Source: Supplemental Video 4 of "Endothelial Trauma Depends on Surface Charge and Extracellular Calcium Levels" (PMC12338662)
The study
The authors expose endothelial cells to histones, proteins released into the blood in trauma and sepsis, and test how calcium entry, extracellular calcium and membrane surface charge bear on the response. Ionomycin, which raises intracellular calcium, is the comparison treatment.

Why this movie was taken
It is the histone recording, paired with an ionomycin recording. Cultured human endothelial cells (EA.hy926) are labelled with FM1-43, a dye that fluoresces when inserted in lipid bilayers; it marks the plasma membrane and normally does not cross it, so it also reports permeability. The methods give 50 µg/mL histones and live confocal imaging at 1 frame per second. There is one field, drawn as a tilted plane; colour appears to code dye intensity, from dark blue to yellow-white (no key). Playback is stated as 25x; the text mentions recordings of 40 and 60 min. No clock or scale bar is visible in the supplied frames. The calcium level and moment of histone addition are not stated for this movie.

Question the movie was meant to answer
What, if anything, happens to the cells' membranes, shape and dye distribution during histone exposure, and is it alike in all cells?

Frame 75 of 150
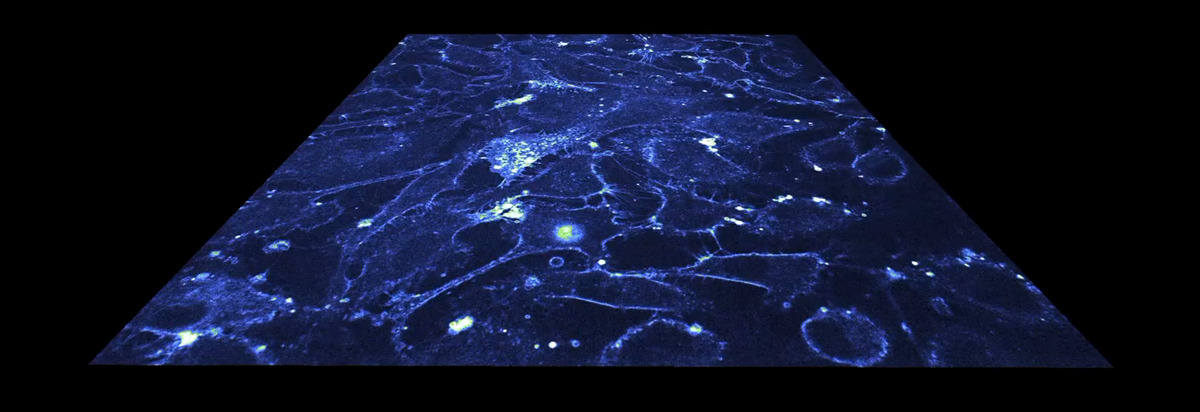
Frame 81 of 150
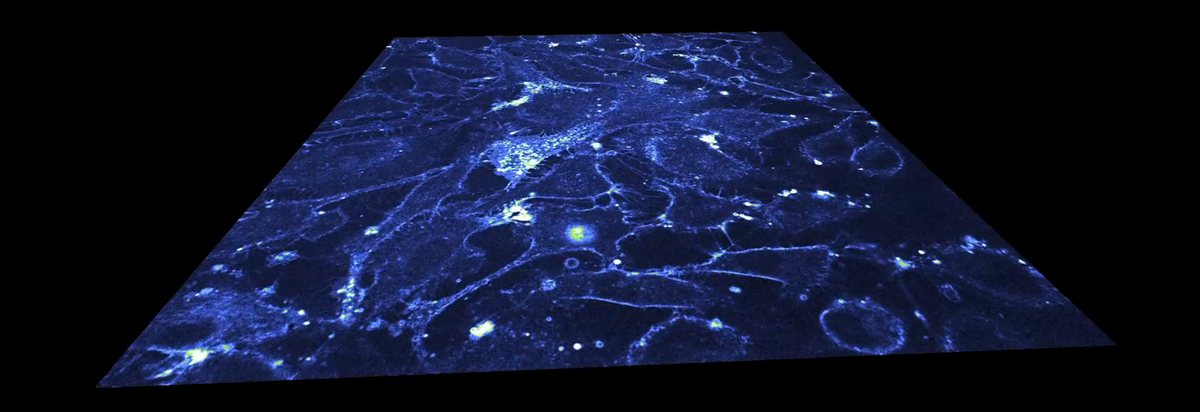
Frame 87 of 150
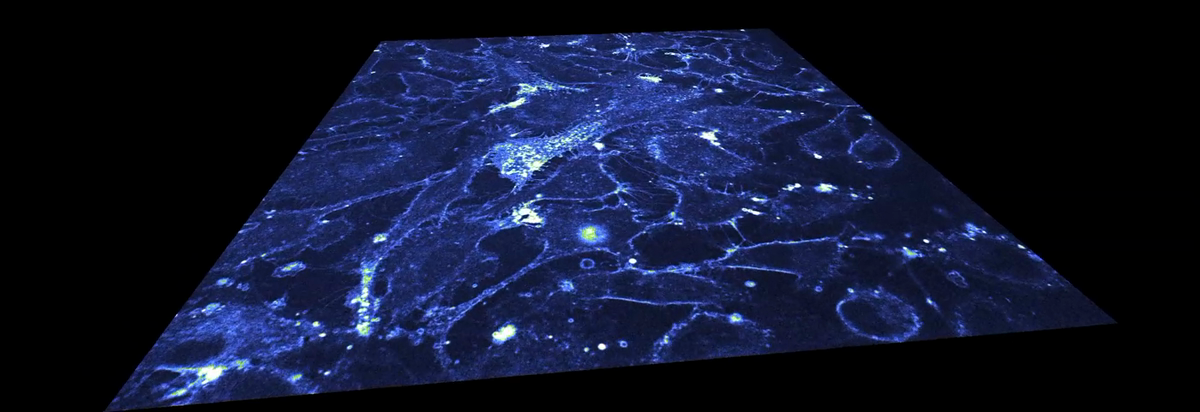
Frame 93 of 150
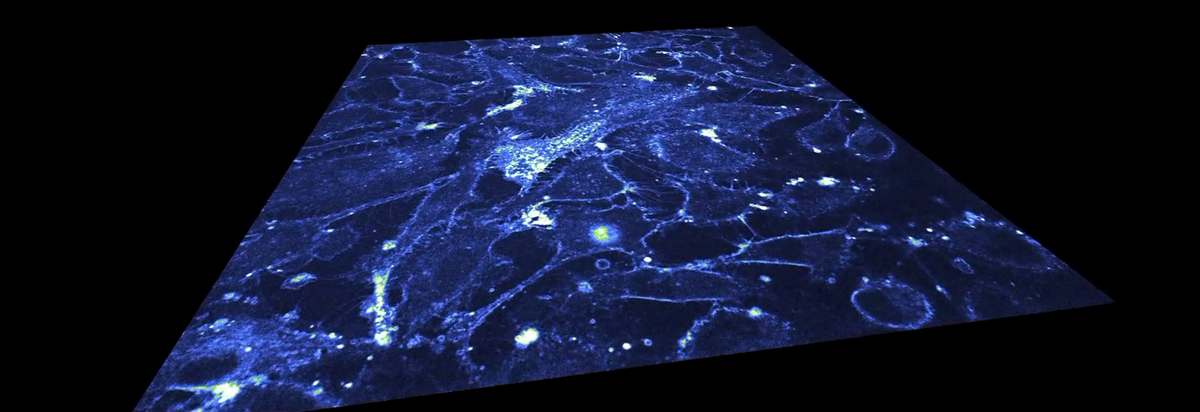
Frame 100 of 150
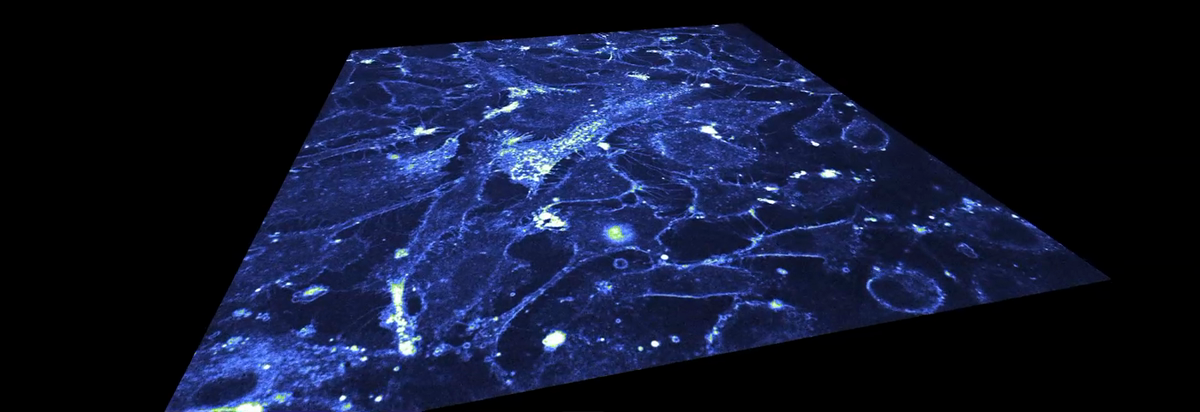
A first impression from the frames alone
Responding membrane first packs densely, then opens into hollow, thick-walled compartments at several sites. Seen: the elongated cell's beads merge into a solid strip, then a dark-centred ring opens in it around 124-128 and persists. The feathery fringe condenses, then shows a dark core inside a bright triangular outline (about 90-150). The larger responder's near end changes from a dense granular patch to a coarse foam of dark holes with bright walls (about 98-150). The notes treat the ring as a single event, but a shared sequence (gather, fuse, hollow out) may be at work. The ring wall is far brighter than ordinary plasma membrane, which a single-bilayer bleb would not be expected to show. Inference: vacuolation of collected membrane, swelling of stacked folds under osmotic or hydrostatic load, or reopening of folds.

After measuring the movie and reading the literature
One bright membrane strip opens into a ring
In one field of histone-treated endothelial cells, one of three named sites, a beaded bright membrane strip, opens into a bright-walled ring; the other two had a dark centre from the start or were already porous, so a shared "pack, then hollow out" sequence is not shown.

The claim is that membrane in histone-treated endothelial cells packs densely and then opens into thick-walled hollow compartments at three sites. It holds clearly at 1 of 3, in one field. The tests that would settle mechanism (raw Z-stacks, a fluid marker, EM, osmotic change) could not be run, so mechanism is untested.

The ring is real. After removing tilt and rotation, bright beads appear along the elongated cell's edge from about frame 81. The upper stretch becomes solid; the lower stays beaded beside dim bubbles. Small gaps exist at 106-122, a 78 px lumen flickers at 124 and is lost at 126, then one lumen grows from 128 to about 200 px by 140. The centre falls from 207 to 86 while total brightness stays nearly flat, so material was rearranged. The solid part never opened.

The fringe does not fit. Its dark core is outlined by 72-74 as bright arms grow around a gap, and never passed 98 of 255.

The near end is weak. Dark spaces appear within about eight frames of lighting up; their area roughly doubles later, without growth in number or texture scale. One 32 px patch there did empty, which counts against a purely static reading. Dye entering around unstained spaces is the simpler inference.

The wall is bright, but not shown to be thick or multilayered: 7 px at half height against 8 px for an ordinary rounded cell, with the display saturated. By eye, a plain bleb in media-12 also gains a bright rim.

In five other movies, viewed as sampled frames, no second case was seen; only three are other histone recordings, covering two fields, and media-13 appears to be the same recording.

The passages read describe patchy uptake, ruffling, rounding and blebbing, not this sequence. Fig. 3A appears to show this field after 40 minutes, with the ring unmarked and a new large ring at the near end. That argues against a momentary focus gap and leaves later hollowing open, though slice or projection is not stated.

Best reading: one instance of small compartments giving way to a larger bleb or vacuole, pooled with two unlike events. The nearest outside paper opened, PMC9944300, models coarsening inverse blebs in endothelial cells under pressure. What remains new is one filmed beaded strip opening during histone exposure; coalescence, lumen identity and any histone cause are inference.

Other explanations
A. Shared gather-fuse-hollow programme (about 7%). For: the ring (1 of 3); a small patch at the near end that emptied; Fig. 3A shows one large ring at the near end that is absent at frame 150, so hollowing may come later there. Against: no dense stage at the fringe; near end porous early and not coarsening.

B. For the ring alone, a sideways parting of two folds or a focus gap (about 20%). For: single-plane recording, strip lies along an edge, lumen briefly lost at 126. Against: closed outline, growth then plateau, presence in Fig. 3A. The figure does not say slice or projection, so not excluded.

C. For the ring alone, swelling of stacked folds with a wall of several bilayers (about 15%). For: rim 243 against 99 (small circle) and 109 (rounded cell) at frame 150. Against: the display saturates; wall width is not above the rounded cell's (7 against 8 px); an isolated vesicle with bright content reads 207-226; by eye a plain bleb in media-12 also gains a bright rim as its cell fills with dye.

D. Warp, rotation or compression artefact (<3%): ring present in many consecutive rectified frames.

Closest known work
PMC12338662 (source, opened in passages): same cells, dye and apparently same field; reports blebs and patchy uptake, prints the ring without comment. Left over: the time course of a beaded strip opening, n = 1.

PMC9944300 (opened in passages; nearest outside paper): model of inverse blebs, or giant vacuoles, in endothelial cells, with Ostwald-like coarsening. Same: small compartments giving way to a larger one. Differs: pressure load on Schlemm's canal cells, no histones, no bright collected membrane. It does not test this mechanism.

PMC8355319 (abstract only): colliding ruffles close into macropinosomes. PMC11542918 (abstract only): giant vacuole by a macropinocytosis-like process. Both differ in stimulus and setting.

Four completed searches returned no histone-induced strip-to-ring case; two more searches could not run, so the search is incomplete.

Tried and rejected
Playback rotation as cause: ring remains after rectification. General late hollowing: whole-field scan gives the ring as the only sizeable, mostly enclosed case, with a few patches under 35 px unresolved. Near-end coarsening by correlation length: no growth. A left-hand patch (about x 195, y 500): holes appear while it brightens; its hole area rises from 0.8% at 100 to about 3% at 148, so some late opening of contrast occurs there too. Wall brightness as bilayer count: saturated. Physical size: no legible scale label for this field. A media-12 rim measurement (145 to 246-255) used different boxes that may include cell body, so only the visual comparison is kept.

